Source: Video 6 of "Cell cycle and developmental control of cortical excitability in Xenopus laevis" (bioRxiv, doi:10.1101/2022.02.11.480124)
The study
The authors film and quantify cortical excitability, the ability of the cell cortex to generate traveling waves of protein activity, in Xenopus laevis oocytes, activated eggs and early embryos.

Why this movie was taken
To follow the cortex of one cell continuously at high resolution. The cell is an oocyte matured with progesterone and then activated with ionomycin; activated oocytes continue to cycle biochemically but do not undergo cytokinesis, so no furrow disturbs the view. No inhibitor is mentioned. Left panel: GFP-UtrCH, a probe for F-actin. Right panel: mCh-EMTB, a probe for microtubules, used by the authors to infer cell cycle state. Both are shown in grayscale, brighter meaning more signal. Swept-field confocal, 60x objective, maximum intensity projections of the cortex. The clock (min:sec) runs from 00:00 to 27:55 over 336 frames, about 5 s apart; time since activation is not stated. Scale bar 20 µm.

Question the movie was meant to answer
Do cortical F-actin dynamics change over time in an activated oocyte, and if so, how do any changes relate in time to the microtubule channel?

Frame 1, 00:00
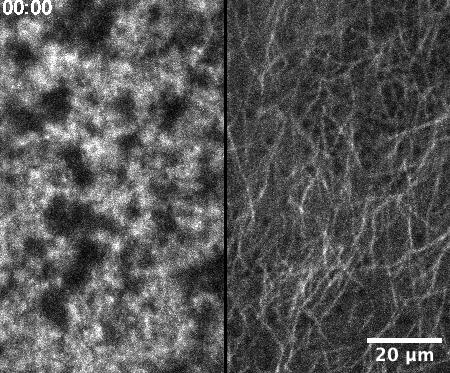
The cortex of this activated oocyte is a thin actin-rich layer beneath the plasma membrane, with microtubules running through and just below it. In frog and starfish eggs, earlier work showed that this layer can behave as an excitable medium: active Rho promotes its own activation, probably through the GEF Ect2, and drives actin assembly, while F-actin brings in a Rho-inactivating GAP (RGA-3/4) that shuts Rho off after a delay. The result is traveling waves of Rho followed by F-actin. Cdk1 also cycles here without division, and high Cdk1 generally makes microtubules shorter and less stable, so the EMTB-labelled array serves as an indirect cell cycle readout. The experiment asks whether actin behavior changes as that array changes.

At 00:00 the cell looks interphase-like, with low Cdk1 activity inferred: long, often curving microtubules and bundles, many spanning tens of micrometers, form a continuous network with no aster or spindle in view. UtrCH shows F-actin throughout the cortex but unevenly, with irregular rich patches merging around actin-poor areas roughly 5–10 µm across. These could be phases of ongoing waves or a slowly changing mesh; a single frame cannot tell, because excitability shows only in how the patches move and turn over.

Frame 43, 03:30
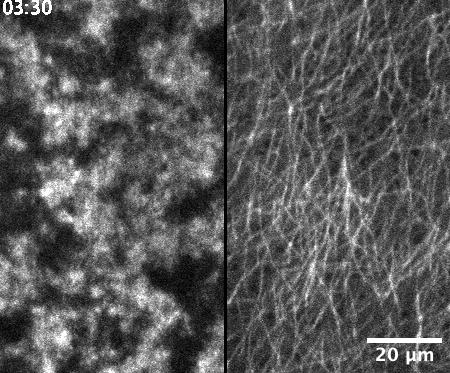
The cortex is actively remodelling its F-actin while the cell appears to stay in interphase, which settles the earlier ambiguity against a slowly changing mesh. UtrCH-rich patches and actin-poor gaps rearrange within about half a minute, so gaps present at one moment have filled or changed shape soon after, and actin must be assembling and disassembling locally. That fits an excitable cortex, but no clean wave front can be followed here, and Rho itself is not imaged. The gaps also become larger and more connected, some exceeding 10–15 µm by 02:20 to 03:30, suggesting that actin-poor phases are becoming more extensive or better coordinated.

Microtubules change more gradually: the EMTB-labelled array becomes denser, and a thick bundle near its middle persists from about 01:45. Continued polymerization and bundling under low Cdk1 would explain this, though a small focus shift could contribute. Microtubules show no sign of the shortening expected on mitotic entry.

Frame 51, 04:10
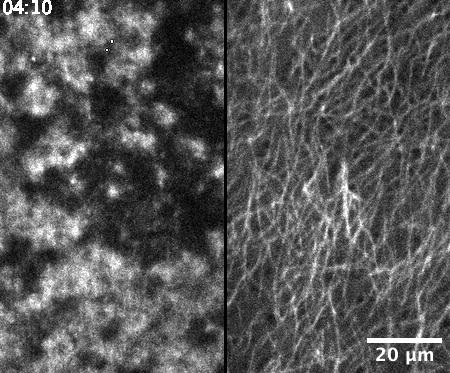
The cortex is now turning F-actin over in larger domains, with disassembly winning in one region while assembly wins next to it. In the middle of the view, the broad UtrCH-rich sheet thins from about 03:45, narrows into bands and by 04:10 is reduced to scattered foci, leaving an actin-poor area over 20 µm across. Over the same 40 s, the large gap toward the lower right fills with F-actin. Opposite changes in neighboring cortex, while microtubules stay sharp, argue against a focus shift or global actin loss.

This is what delayed inhibition predicts: actin-rich cortex shuts off Rho and loses filaments, while recovered cortex assembles again. Rho and RGA-3/4 are not imaged, so that link is inferred, and I still cannot follow one clean front.

Microtubules remain long and dense, and the thick central bundle persists, so actin domains are reorganizing without an obvious cell cycle transition.

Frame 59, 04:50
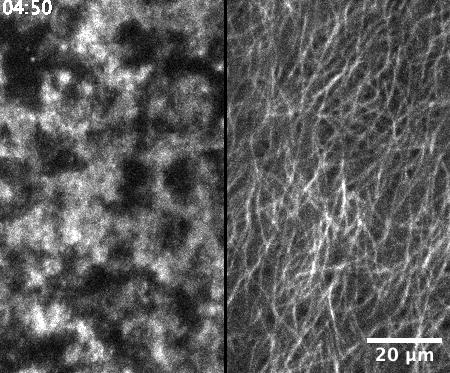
The cortex has largely swapped actin-rich and actin-poor phases. The actin-poor area in the middle, emptied by 04:10, is mostly refilled by 04:45, so this cortex recovers and reassembles F-actin within roughly 35 s. Part of the refilling is directional: by 04:25 a UtrCH-rich lobe reaches into the gap from the sheet below it. Elsewhere diffuse signal rises in place, so spread from an edge and local initiation probably both contribute. Meanwhile that lower sheet breaks up, with an actin-poor band crossing it by 04:45, and another gap opens at upper left.

Cortex that loses F-actin and soon regains it supports excitable turnover over one-way loss. Recovery is uneven, however: two gaps about 8–10 µm wide stay open from about 04:25, perhaps still refractory or simply not yet reached by activation.

Microtubules remain long and dense. The central bundle is thinner and dimmer, possibly loosening or shifting in depth, but a single bundle does not indicate mitotic entry.

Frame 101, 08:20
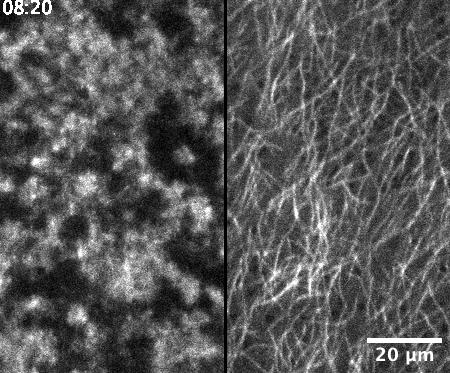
The cortex keeps cycling between F-actin assembly and loss, and the same patches now go through it more than once. A broad actin-poor band crosses the upper middle at 05:25, has largely refilled by 06:35, partly reopens at 07:10 and fills again by 07:45. Lower cortex has large gaps at 06:35, is actin-rich at 07:10 and partly empties again by 08:20. Across the view, patches show a weak tendency to recur about every 80 s. Repeated recovery fits an excitable medium, with delayed inhibition ending each actin phase, although Rho and its GAP remain unseen. Gap extent now fluctuates around a plateau, with roughly 15% of the cortex actin-poor against about 5% at 00:00, so the growth noted by 03:30 has held but slowed.

At 08:20 a compact focus about 5 µm wide sits inside a gap roughly 20 µm across, either a new initiation site or a remnant. Neighboring domains remain out of phase.

Microtubules are still long, and bundles have rearranged near the middle. Filaments cover as much of the cortex as at 04:50, so polymer is being reorganized without net loss and nothing indicates mitotic entry.

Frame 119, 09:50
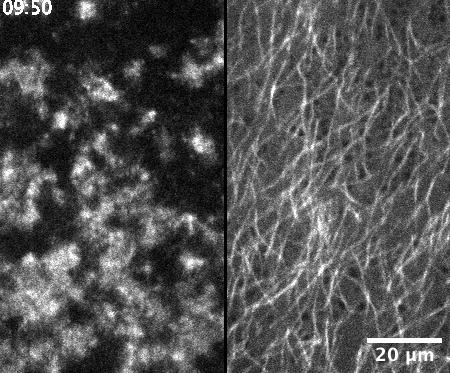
The cortex is now switching between F-actin-rich and F-actin-poor states over a larger scale, with clearing sweeping inward from the upper edge. The sheet there breaks up by 09:05, and by 09:20 that cortex is nearly empty. The actin-rich band just below it then fragments into compact foci, roughly 5 µm wide, by 09:50. Lower cortex meanwhile fills its gaps by about 09:05 and stays mostly actin-rich, so actin is not being lost globally.

The ordered loss suggests neighboring patches are entering inhibition in sequence, probably as the trailing side of a broad, ragged wave. The surviving foci could be remnants or new initiation sites. The emptied zone has stayed open about 30 s, still within the recovery time seen earlier, so lost excitability cannot be inferred.

Microtubules keep full coverage until about 09:20. Only in the last half minute does the array begin to open, mainly in the upper cortex, as diffuse EMTB signal rises slightly between filaments. This fits the start of modest depolymerization, possibly from rising Cdk1, though a depth shift could contribute; mitotic entry is not yet established. Actin clearing therefore starts before any measurable microtubule loss.

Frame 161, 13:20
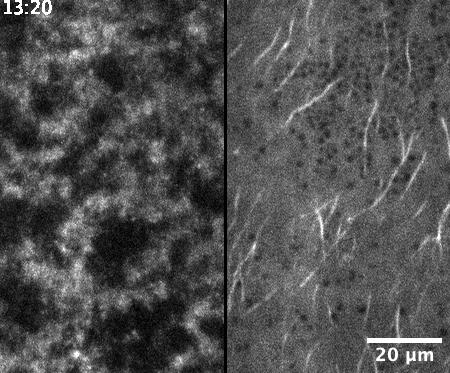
The cell has now very probably entered M phase. Its microtubule array collapses over about three minutes: half of the filament coverage is gone by roughly 11:05 in the upper cortex and 11:40 in the lower, where a thick remnant thins out only by 12:45. The remaining filaments stay sharp while diffuse EMTB stays high or rises a little and round, probe-excluding organelles become visible between them. That supports depolymerization releasing EMTB, probably under rising Cdk1, and makes the earlier depth-shift alternative unlikely. The uneven timing could reflect Cdk1 activity spreading across the cortex.

F-actin changes regime in two steps. By 10:25–11:00 the lower sheet also breaks up, so the clearing I called local at 09:50 became widespread, with about 60% of the cortex actin-poor and the rest in compact, bright patches. At 11:00 some form a partial ring around an actin-poor center, as expected if a wave leaves inhibited cortex behind it. Overall F-actin is lowest near 11:25. From 12:10, F-actin refills broadly, and by 13:20 it forms a dimmer, more continuous mesh in the upper cortex while large gaps, up to about 15 µm, persist lower down. The sparse phase thus begins before most microtubules disappear, and refilling accompanies their loss. Shared cell cycle control is plausible, but one transition cannot establish cause.

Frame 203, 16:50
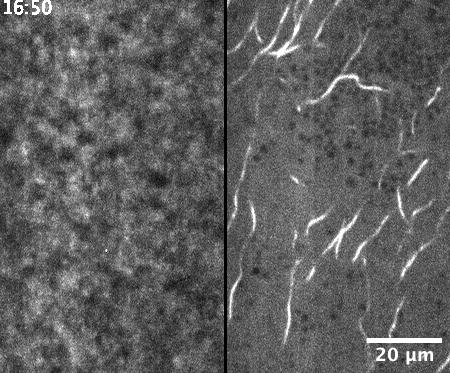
The cortex has largely stopped forming distinct actin-rich and actin-poor domains while microtubules remain depleted. F-actin closes the upper gaps by 13:55, the lower ones mostly by 15:05, then stays a low-contrast mesh with fine mottling. Upper cortex also lost its microtubules first, so both changes may follow the same spreading M-phase signal. Damping lags that loss by one to two minutes.

Both extremes disappear: gaps fill and bright patches fade while mean F-actin signal rises. This suggests that local Rho activation and delayed inhibition no longer produce large swings, rather than that cortical actin is lost. The mesh is not frozen: its mottling still turns over in about 15 s, at roughly a third of the earlier amplitude. High Cdk1 could cause the damping by restraining Ect2, which in human cells joins the plasma membrane only once Cdk1 falls [PMC5177604], but neither is imaged here. Defocus could blur actin, but sharp microtubules argue against it.

Polymer is lowest near 14:45. The few remaining microtubules become shorter, brighter segments, probably bundles of stable survivors, and by 16:50 a few more bright bundles have gathered at the upper left and right of center. One near the top bends after 15:05, consistent with buckling or motor-driven sliding. No dense array has regrown, so mitotic exit is not yet evident.

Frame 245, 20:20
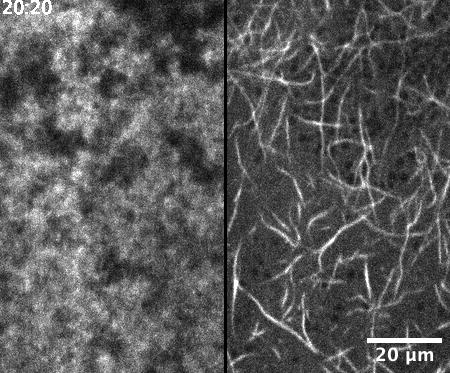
The cell is now very probably leaving M phase, and the cortex is regaining its F-actin swings as microtubules regrow. Regrowth begins by about 17:10–17:30, when bright bundles lengthen and new ones appear in the upper cortex while diffuse EMTB there starts to fall, as expected if the probe rebinds polymer. New filaments multiply in the upper cortex by 18:35 and fill the lower cortex mainly after 19:00, so exit may spread the same way entry did. Falling Cdk1, probably through cyclin B destruction, would explain the regrowth. Some filaments coil or bend into loops, consistent with motor forces or growth against obstacles.

F-actin stays a low-contrast mesh through 18:35, lowest in contrast near 17:45. Small gaps appear by 19:10, multiply by 19:45 and widen in the upper cortex by 20:20, while part of the central gap refills within 35 s. Local assembly and loss are therefore resuming, consistent with Ect2 and Rho released from restraint, though neither is imaged. Clear actin patterning follows the start of microtubule regrowth by about two minutes, again with the upper cortex first. This suggests shared cell cycle control, but the order leaves room for a microtubule contribution. No clean wave is visible yet.

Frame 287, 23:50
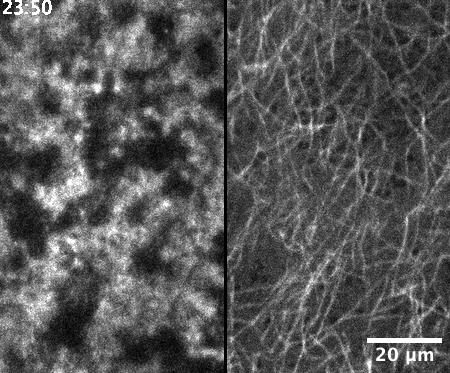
The cell is now very probably back in interphase, and its cortex has regained large F-actin swings. Long, thin microtubules fill in among the short, bright survivors by 21:30 and form a dense, overlapping network by 22:05, as expected once Cdk1 falls. Regrowth stays uneven, with a pocket at the lower left still sparse at 23:50.

F-actin patterning returns across the whole view by 20:55, when a gap about 20 µm long opens at the lower right before the microtubules there are dense; it has refilled by 21:30. A full array therefore isn't needed for these swings. That fits a shared cell cycle cue, but regrowth was already several minutes old, so a partial array could still contribute. Contrast then deepens: an actin-poor band crosses the middle at 22:40, is largely refilled by 23:15 and partly reopens by 23:50. Patches now tend to recur about every 75 s, close to the rhythm of the first interphase, so the M-phase quiet was reversible, consistent with restored Rho activation and delayed inhibition, though neither is imaged. Fronts remain mostly too ragged to follow.

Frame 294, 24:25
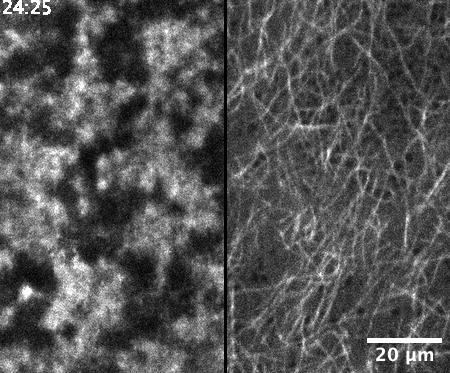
Back in interphase, the cortex is running strong assembly–loss cycles, and part of the pattern now looks as if it is traveling. At lower left, an actin-rich patch extends rightward into the neighboring gap from about 24:00, while the cortex behind it empties by 24:10–24:25. Its crest advances steadily, 4–5 µm in 25 s, about 0.2 µm/s, and by 24:20 the patch merges with an actin-rich strip on the far side of the gap, which makes the domain look broader and farther on than the crest alone. Assembly ahead with loss behind is what Rho activation followed by delayed inhibition would produce, so this is a good candidate wave, though some F-actin also rises in place.

Just above, a horizontal F-actin-rich band persists to about 24:10, then is largely lost by 24:25, while the large central gap partly refills. A compact focus brightens by 24:10 inside the cleared lower-left cortex, so local assembly, not only a surviving remnant, probably sustains it.

Microtubules remain long and dense, with some bundles rearranged, so this vigorous actin turnover occurs without a sign of renewed mitotic entry.

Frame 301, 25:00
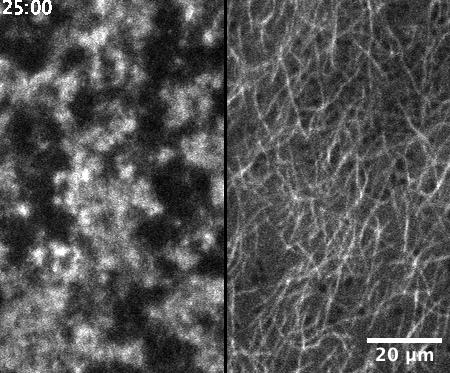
The cortex is still running strong interphase cycles, and over these 35 s neighboring domains largely trade phases. The central actin-poor gap begins filling around 24:35 and by 24:50 is part of an F-actin-rich sheet about 25 µm across, while actin-rich cortex on its left and right empties. Near the top, another gap fills as the sheet to its right clears. This local exchange fits recovered cortex assembling actin while actin-rich cortex enters delayed inhibition, though Rho and its GAP remain unseen.

The candidate wave from 24:25 soon dies. Its crest advances another 4 µm or so until about 24:40, but its right edge has stalled by about 24:35; its domain then fades, and the cleared cortex behind it refills by 24:50. Excitation there was probably short-ranged, perhaps blocked by refractory cortex. A bright ring about 9 µm wide is left at the fading domain's upper edge, either a remnant or a small outward wave.

Microtubules remain long and dense. A short bright bundle in the upper middle fades, consistent with unbundling or a depth change, without broader loss that would suggest mitotic entry.

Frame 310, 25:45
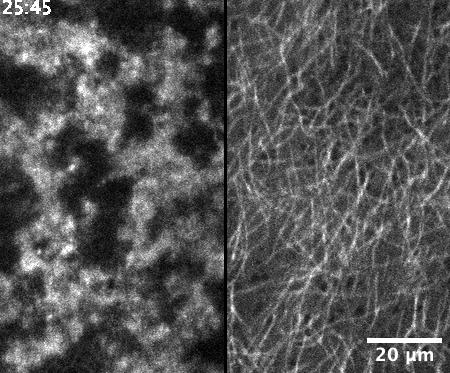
The cortex has produced its clearest candidate wave so far: the central F-actin-rich sheet splits and its two sides move apart. Between about 25:15 and 25:45 its left edge advances roughly 5 µm into cortex that was actin-poor, and the crest on its right moves a similar distance the other way, each at about 0.2 µm/s, much like the candidate at 24:25, while F-actin also fills most of the gap on the right. Cortex between them thins by 25:30 and empties by 25:40, leaving a gap over 30 µm long. Outward assembly with loss behind fits Rho activation followed by delayed inhibition, though some right-hand filling occurs in place. A small hooked focus, left behind as its surroundings clear, is probably a remnant.

At upper left, the actin-rich band and the gap above it exchange phases. The ring seen at 25:00 loses its outline by about 25:15, so it gives no support for a sustained outward wave.

Microtubules stay long and dense with only local rearrangement, so the cell remains interphase-like.

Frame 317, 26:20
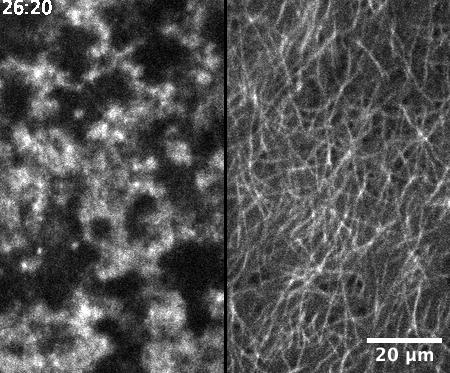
The cortex is completing another local cycle, and the candidate wave from 25:45 carries on. Its left side spreads F-actin into the remaining gap there, filling most of it by about 26:10. The central cortex emptied behind it mostly refills between 26:00 and 26:10, about 30 s after clearing and close to the recovery time seen at 04:50. The hooked focus fades into this refill without seeding its own wave, but a second focus just below it, about 4 µm wide at 25:50, brightens and widens into part of the refilled sheet by 26:10. Some recovery therefore probably starts from surviving or newly formed foci.

Actin-rich cortex meanwhile enters its loss phase. The upper sheet breaks into thin strands around gaps, the lower-left domain shrinks to small foci, and a gap at least 17 µm wide opens at lower right. Right of center, a bright patch hollows into an arch around an actin-poor core, as delayed inhibition (Rho unseen) would predict.

Microtubules stay long and dense. Several converge in a small star at the right, perhaps crossing or motor-gathered bundles, but nothing indicates mitotic entry.

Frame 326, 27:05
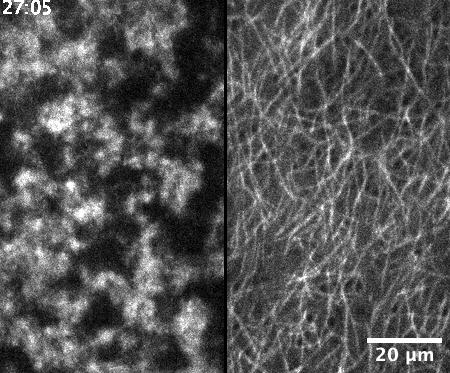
The cortex goes through another exchange of phases, with recovered areas assembling F-actin as the sheet in mid-view enters loss. Around the upper strands, gaps refill into a continuous sheet by about 26:50, so the breakup seen at 26:20 was a brief trough. The lower-left gap fills from about 26:40, mostly in place. The central sheet, rich since about 26:10, loses its lower band first, by 26:40, then fragments, leaving a gap about 15 µm wide by 27:00. The arch beside it also breaks up, joining the right-hand gap.

The lower-right patch looks like another candidate wave: F-actin extends up and left by 26:50 while a second domain appears to its right, and the cortex between dims. This repeats the 25:45 splitting, as expected if inhibition (unseen) follows assembly outward.

Microtubules stay long and dense. The small star at the right disperses by 26:50, favoring a transient crossing or bundle over a stable aster. Interphase persists.

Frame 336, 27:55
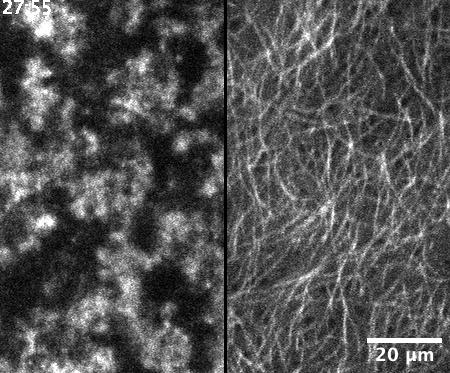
The cortex ends the movie still excitable, and one central domain hollows out and refills. Its F-actin consolidates by 27:20 and forms an arch over an actin-poor core by 27:30; the core then steadily fills by 27:55 while the upper arch dims where it stands. The domain's center shifts about 8 µm in 35 s, near 0.2 µm/s, but mostly because one part fills as the other fades, so it is weaker evidence for a wave than the 24:25 and 25:45 cases. It still shows recovered cortex assembling F-actin as delayed inhibition (unseen) ends the neighboring phase.

Elsewhere, phases swap: gaps in the upper cortex and at mid-right fill, the upper-left sheet shrinks to compact patches, and much of the lower-left sheet empties.

Microtubules stay long and dense. Several now converge near the middle, probably another crossing or bundle, so the cell remains interphase-like.

Across the movie, large F-actin swings accompany dense arrays and fade in M phase. F-actin clears before the microtubules collapse, which argues against microtubule loss as its trigger. Damping, however, follows that collapse, and the swings return about two minutes after regrowth begins. Shared cell cycle control is the simplest reading, but one passage through M phase cannot exclude a microtubule contribution.

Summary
The cortex behaves as an excitable actin layer whose activity rises and falls with the cell cycle. From 00:00 to 09:50, under a dense interphase-like microtubule array, patches of cortex repeatedly assemble F-actin, lose it and recover, sometimes within about 30 s and with a weak tendency to recur every 70–90 s. Delayed inhibition of Rho by F-actin-recruited RGA-3/4, known from other work [PMC9206115], would explain this, but neither protein is imaged. By 10:25–11:00, about 60% of the cortex is actin-poor and the rest holds compact bright patches. Microtubule loss becomes visible from about 09:50, is half complete by 11:25 and nearly complete by 13:20, very probably as Cdk1 rises. F-actin refills into a low-contrast mesh by about 15:05 that lasts through 18:35; it still turns over, at roughly a third of the interphase amplitude, so the swings are damped while actin remains. Microtubules begin to regrow at about 17:10–17:30. Actin gaps return from 19:10 and span the view by 20:55, and the array is dense by 22:05. Strong swings then continue to 27:55, with candidate waves spreading at about 0.2 µm/s (23:50–24:40, 25:15–25:55).

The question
Yes: cortical F-actin dynamics change, from large local swings to a low-contrast mesh and back. The swings accompany dense microtubules (08:20, 25:00, 27:55), and the quiet mesh accompanies sparse ones (16:50–18:35). The transitions have an order. F-actin starts clearing from about 09:05, before measurable microtubule loss; microtubules are half lost by 11:25; actin contrast is half lost only by 13:10. On exit, regrowth leads: half the filament coverage is back by 18:25, half the actin contrast by 20:20, while the array is still open. The early clearing favors a shared cell cycle cue, but damping and recovery both follow the microtubules, so this movie alone cannot exclude their influence. One complete M phase in one cell cannot show that the relation recurs each cycle; a companion movie of a dividing embryo, without a microtubule label, does show actin contrast rising and falling about every 25–30 min. Cdk1 and Rho are not imaged. Fronts are ragged, yet in both interphases cortex 10–15 µm from an actin-rich patch tends to become actin-rich 25–40 s later, more than oscillation in place would give, so real spread contributes alongside filling in place.

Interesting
1. Actin contrast builds through interphase: the actin-poor share of the cortex rises from about 5% at 00:00 to 39% at 09:55, and from about 2% at 20:20 to 29% at 27:55. Intermediate or rising Cdk1 might favor excitability before high Cdk1 suppresses it. Fairly sure of the pattern, unsure of the cause. Test: image a Rho-GTP probe and a Cdk1 sensor over several cycles, and hold Cdk1 at graded levels.

2. The upper cortex leads every transition: microtubules half lost at 11:05 against 11:40 lower down and half regrown at 18:00 against 19:00, actin contrast half lost at 12:40 against 13:40 and half restored at 20:05 against 20:35. A cell cycle wave may cross the cortex. Fairly sure of the order, less of the cause. Test: a wider view with a Cdk1 sensor, or local Cdk1 inhibition; depolymerizing microtubules would show whether the actin changes need them.

3. A few short, bright microtubules survive M phase, and some filaments curl during regrowth (20:20). Survivors may be stabilized bundles, perhaps moved by cortical motors. Fairly sure they exist, unsure what they are; EMTB itself may stabilize them. Test: low-dose EMTB, an end-binding (EB) plus-end marker and dynein inhibition.

